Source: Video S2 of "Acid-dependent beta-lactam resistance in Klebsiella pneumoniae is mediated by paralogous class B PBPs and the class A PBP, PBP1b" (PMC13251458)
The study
The authors grow K. pneumoniae TOP52, a urinary tract infection isolate, and gene deletion mutants at acidic (4.8) and neutral (6.8) pH, and examine growth, cell shape, division and response to beta-lactams.

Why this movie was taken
It appears to show the ΔftsI2 mutant, which lacks PBP3PARA, a second copy of the division transpeptidase PBP3. Cells were grown in acidic LB, then placed on LB agarose pads of acidic or neutral pH; this is probably the acidic pad, but the caption does not say. No antibiotic is mentioned for this experiment. Single greyscale panel: propidium iodide (1.5 µM in the pad), which brightens cells that have lost membrane integrity. Video S1 is the matching phase-contrast movie. Fluorescence was taken every 10 min; the printed clock, read as h:min, runs 00:00 to 01:00. 37°C, 100× objective; no scale given.

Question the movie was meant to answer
How do acid-grown ΔftsI2 cells behave over time on the pad, and does their membrane integrity change?

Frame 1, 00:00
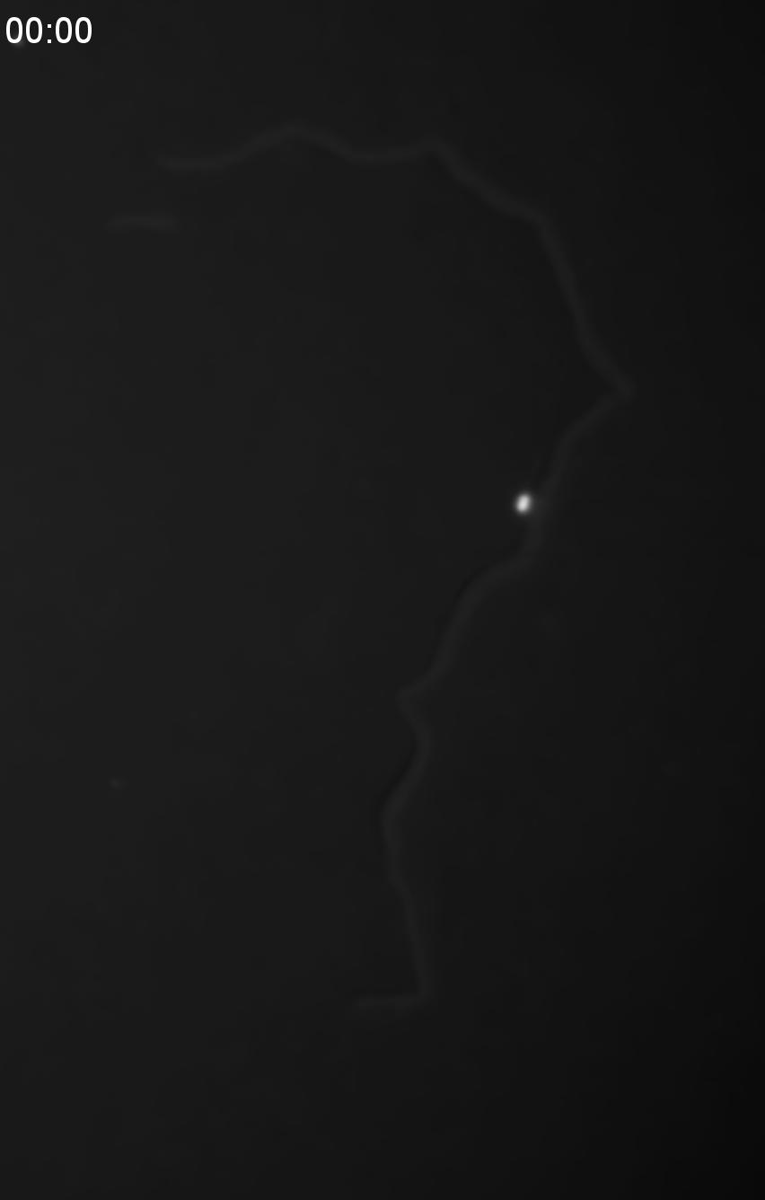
Rod-shaped Klebsiella grows by inserting peptidoglycan along its side wall, then divides when FtsZ assembles a divisome at midcell, where the transpeptidase PBP3 (FtsI), working with FtsW, crosslinks the septal wall. TOP52 carries a second copy, PBP3PARA, encoded by ftsI2. This mutant lacks it, so the experiment probes whether acid-grown cells can divide without it and whether their envelope stays sealed. Propidium iodide is normally kept out by an intact inner membrane; once that fails, it enters, binds nucleic acid and brightens strongly.

The cells start as a kinked thread roughly twenty times as long as the short rod near one end. Propidium cannot resolve joints in it, but the matching phase-contrast movie shows notches at several bends already, so this is a chain of at least eight unseparated cells. Some approach rod length, while others are several times longer. Elongation has therefore outrun division in part of the chain, probably during acidic growth before imaging. This fits PBP3PARA supplying septal synthesis at low pH, although in Salmonella PBP3 alone supports division in acid as well (PMC5736910).

Chain and rod are barely above background, so their membranes still seem to exclude the dye; the faint outline is probably weak residual dye or autofluorescence. One compact body against the flank of a long cell is intensely propidium-positive, perhaps a small dead cell or a DNA-containing fragment. Whether it is attached is unclear.

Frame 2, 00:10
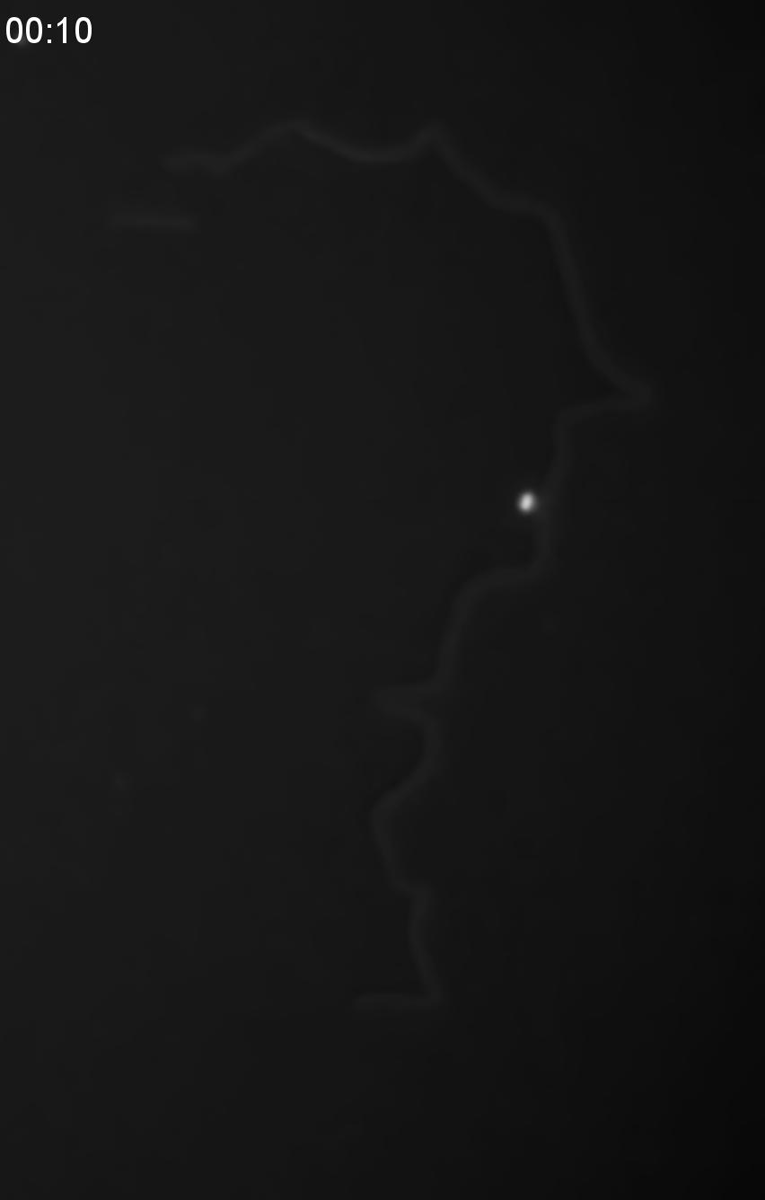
The chained cells are alive and elongating. Their summed length gains about 15% in ten minutes, with growth in every cell, and the nearby rod lengthens by about a quarter. The chain's two tips hardly move, so friction with the pad probably holds the thread and growth buckles it at its weakest places. Those places are the joints: phase contrast shows separate poles at the sharpest folds, pushed sideways as the cells on either side lengthen. The rod is pinching at midcell in phase contrast, so division is under way in at least one cell without PBP3PARA.

Most of the chain stays as dim as before, and elongation has not cost those cells their membrane integrity. One cell, third from the end beside the rod, is now slightly brighter along its whole length than its neighbours, with sharp limits at its poles. It may be admitting a little dye, or its autofluorescence may be rising; it is far below the brightness of a fully permeable cell. The stained body stays about equally bright and does not grow, consistent with dead material, while the adjoining cell stays dark.

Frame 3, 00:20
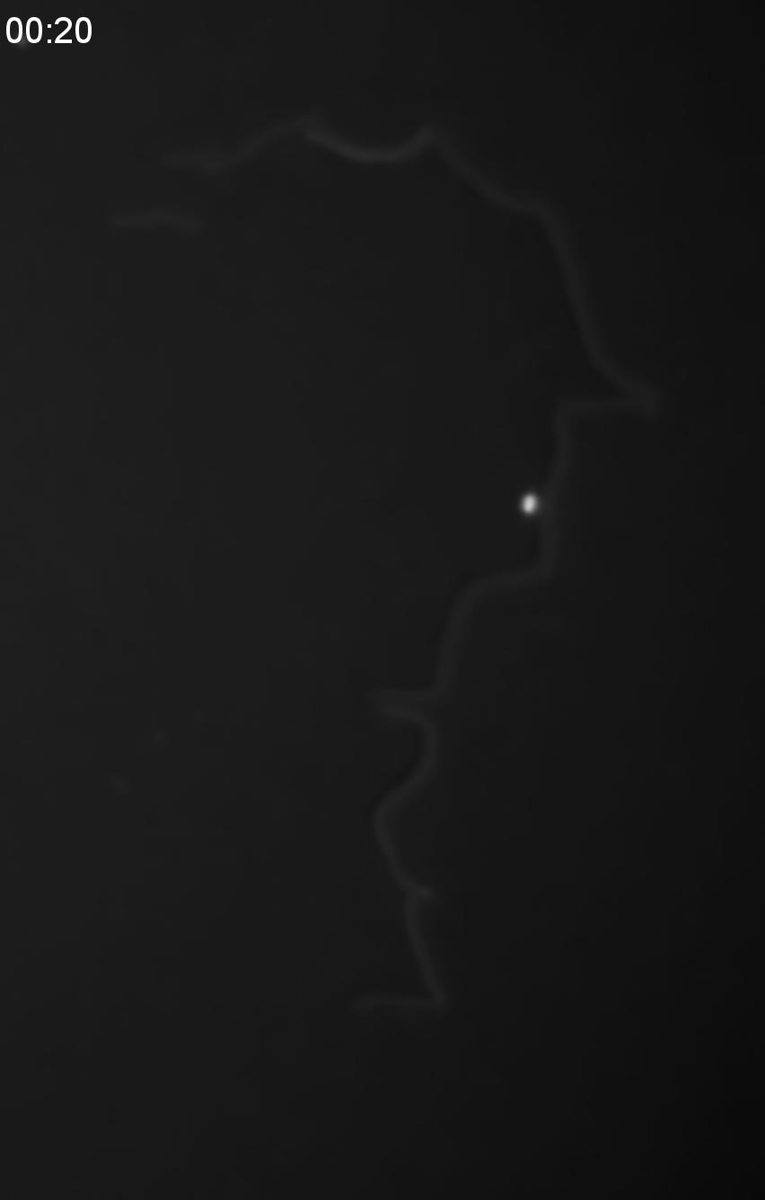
Growth has become uneven along the chain. The summed length rises by only about 5% in this interval, because several of the longest cells have nearly stopped elongating, whereas the short cells at both ends continue. Slowed growth in cells that still exclude most dye suggests a physiological arrest before any gross membrane failure, though mechanical restraint could contribute.

At two bends, one near the end beside the rod and one toward the opposite end, a cell pole now projects past its neighbour. Growth against the pad is pushing already divided cells out of line. The rod divides in this interval: its two daughters are offset at a new joint, as phase contrast confirms. The remaining PBP3 can therefore complete septa without PBP3PARA, while the long cells show that this happens too rarely.

Faint propidium signal is spreading to more cells. The third cell from the rod end has brightened again to about twice the level of its neighbours, and the cell next to last at the opposite end, with the long cell adjoining it, is slightly brighter too. This could be slow dye entry through a compromised inner membrane. No cell stains strongly, and the stained body stays inert.

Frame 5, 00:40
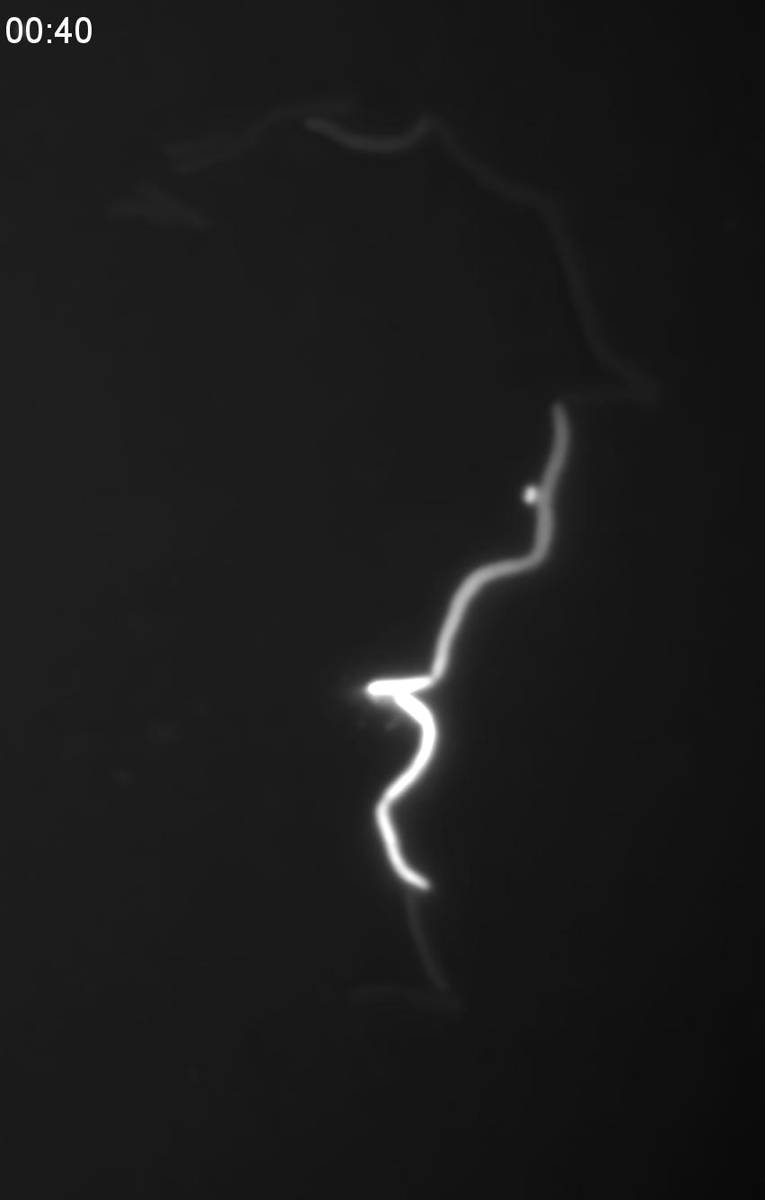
Two long cells lose inner-membrane integrity, beginning where their poles meet at the sharp fold. At 00:30 propidium is brightest at that contact and fades inward along both cells. By 00:40 one is brightly stained throughout, while the other, running toward the small stained body, is bright at the fold and dimmer farther away. Phase contrast shows two separate poles there, so these are two cells failing within the same ten to twenty minutes, with dye spreading inward from the contact. A defective new pole left by incomplete septal repair is a plausible weak point, as is bending stress; the movie reports neither.

The stain stops abruptly at the outer ends, where neighbouring cells stay dark or only faintly stained, so septa there must be sealed. The dying cells are roughly four and six initial rod lengths, so division had been infrequent in them. Both shorten slightly, and the fully stained one turns granular in phase contrast, as expected when turgor and contents are lost. Wisps outside the wall suggest leaking nucleic acid. No ballooning is visible.

The next cell toward the far end, like the third from the rod end, continues to brighten slowly without staining strongly. Short cells near the rod and at the far tip remain dark and lengthen, their poles sliding further past each other, and the rod's two daughters now lie partly side by side.

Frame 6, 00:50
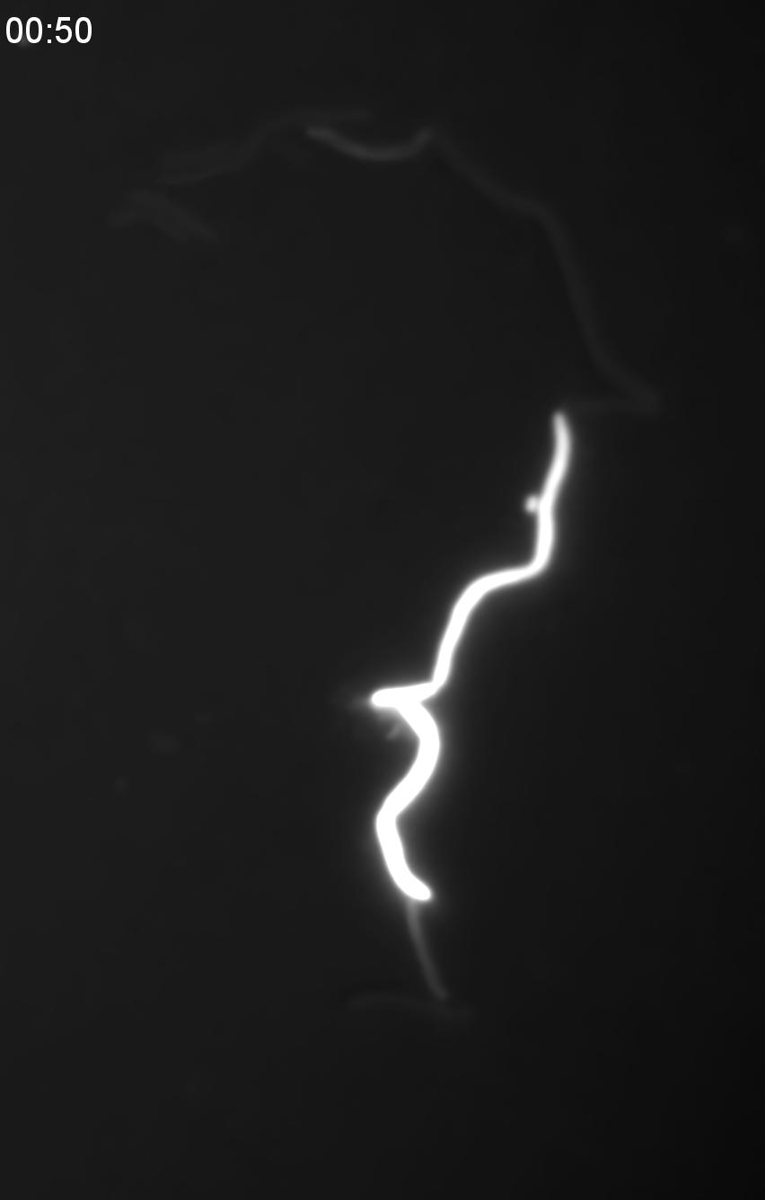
Propidium has gone on entering the second of the two permeabilised cells, so its dimmer part toward the small stained body is now about as bright as the rest. Dye and nucleic acid are still equilibrating inside a membrane that has not resealed. Saturation makes both dead cells look thicker, but they have ended growth and shorten slightly more, without ballooning: the wall holds its shape as contents and turgor are lost. The wisp beside the fold persists and looks somewhat more distinct, consistent with released material held near the envelope.

The outer ends of the stained stretch have held, supporting sealed septa there. The adjoining cell toward the far end has roughly doubled its faint signal. Glare from its neighbour brightens the nearer pole, but the rise extends along its length, so its own membrane is probably leaking. The third cell from the rod end also creeps upward, with no sign of recovery, and no longer lengthens.

The long cell beyond the other end stays dark but has stopped elongating, so growth arrest and permeability are separable here. The short cells near the rod and the cell at the far tip keep growing, and phase contrast shows the rod's daughters pinching at midcell for a second division.

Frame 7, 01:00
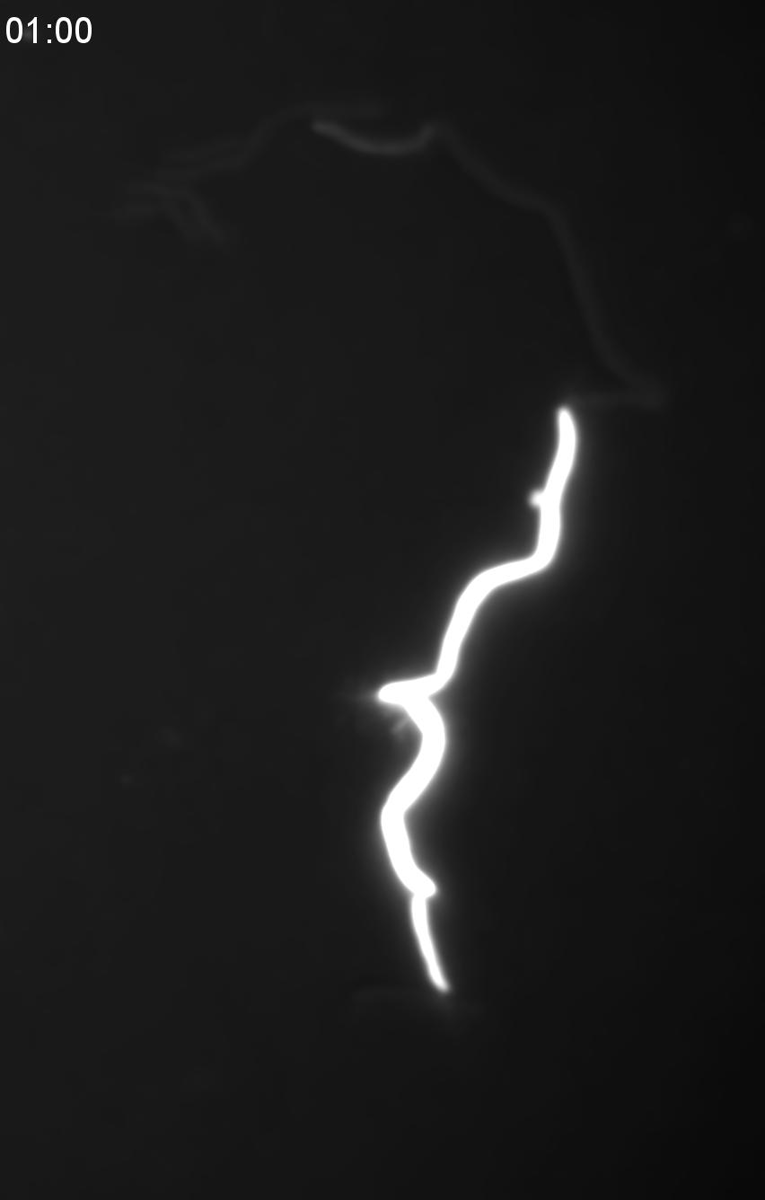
A third cell in the chain has now lost its inner-membrane barrier: the thin cell next to the far end of the stained stretch, only faintly bright ten minutes ago, is strongly propidium-positive along its whole length. Its slow earlier brightening was therefore leakage that ended in abrupt failure, and phase contrast shows its interior turning granular at about 00:52 to 00:54. Its delayed staining and the offset pole at the junction support a completed septum that kept the cytoplasms separate.

Why it failed next is unclear. A damaged shared pole could weaken a neighbour, or each cell could fail independently under the same envelope stress. Its signal rose along its whole length before the neighbour failed, which favours an independent defect. Death is not simply passed along: the short cell at the opposite end of the stretch stays dark, as does the growing cell beyond the new casualty. None of the dead cells balloons or lengthens. The third cell from the rod end remains faintly stained and slightly brighter still, without failing outright.

The rod's two daughters complete a second division, giving four splayed cells, so short cells grow and divide normally enough without PBP3PARA. The long dark cell near the stained stretch remains sealed but no longer elongates. Without a wild-type comparison here, the movie alone cannot tie these losses to missing PBP3PARA.

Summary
*Klebsiella* lengthens by inserting side-wall peptidoglycan and divides when the divisome builds a septum, with PBP3 crosslinking it. In this mutant, which lacks PBP3PARA, growth has outrun division in part of the population: at 00:00 a kinked thread about twenty rod lengths long lies near a short rod. Matching phase contrast shows it is a chain of at least eight cells, some several rod lengths long. By 00:10 summed length has risen about 15%, and the thread buckles at its joints. From 00:20 several long cells hardly elongate, while the rod and the short cells at the chain's ends keep growing; the rod divides by 00:20 and its daughters by 01:00. Faint propidium signal rises in a few cells from 00:10 to 00:20. At 00:30 strong dye entry begins where the poles of two long cells meet; one is fully stained by 00:40, the other by 00:50. A third, adjoining cell brightens slowly from 00:20 and stains strongly by 01:00. The dye stops at cell boundaries, so septa there are sealed. The two long dead cells shorten slightly, and none of the dead cells balloons.

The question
The movie answers it partly. Acid-grown ΔftsI2 cells begin as a chain that includes abnormally long cells. They first elongate; then several long cells arrest, three in the chain lose membrane integrity (from 00:30), and short cells continue to grow and divide. Remaining PBP3 can therefore complete septa, as *Salmonella* PBP3 does in acid without its paralogue (PMC5736910), but not often enough in every cell. Integrity is lost cell by cell, sometimes after slow leakage. In the bottom-panel movies of the same figure, several long cells resume division into short rods and no new cell stains strongly in the hour, though weak staining would be hidden by the dark display. If those are the neutral-pad movies, acid on the pad contributes, but the captions do not state the pad. One chain and no wild-type comparison leave open whether missing PBP3PARA causes the death.

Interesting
1. Dye enters two long cells from the same fold, where their poles meet, at 00:30, and wisps of stained material lie outside it from 00:40 to 01:00. A defective new pole or bending stress could be the weak point. Moderate confidence in the site, low in its cause. Image FtsZ and a fluorescent D-amino acid with propidium at short intervals, and compare straight cells confined in microchannels.

2. Several long cells stop elongating by about 00:10 to 00:20, before strong staining, and one stays sealed though arrested to 01:00. Growth arrest may precede membrane failure rather than follow it. Moderate confidence in the order, low in the cause. Track single-cell growth rate and a membrane-potential dye across many chains, and test whether arrest or cell length predicts death.

3. The third cell from the rod end brightens steadily and faintly from 00:10 to 01:00, without failing; the cell that died by 01:00 showed a similar slow rise first. This suggests limited leakage as an early stage, although autofluorescence remains possible. Moderate confidence in the rise, low in its meaning. Image unstained cells alongside and follow such cells longer.

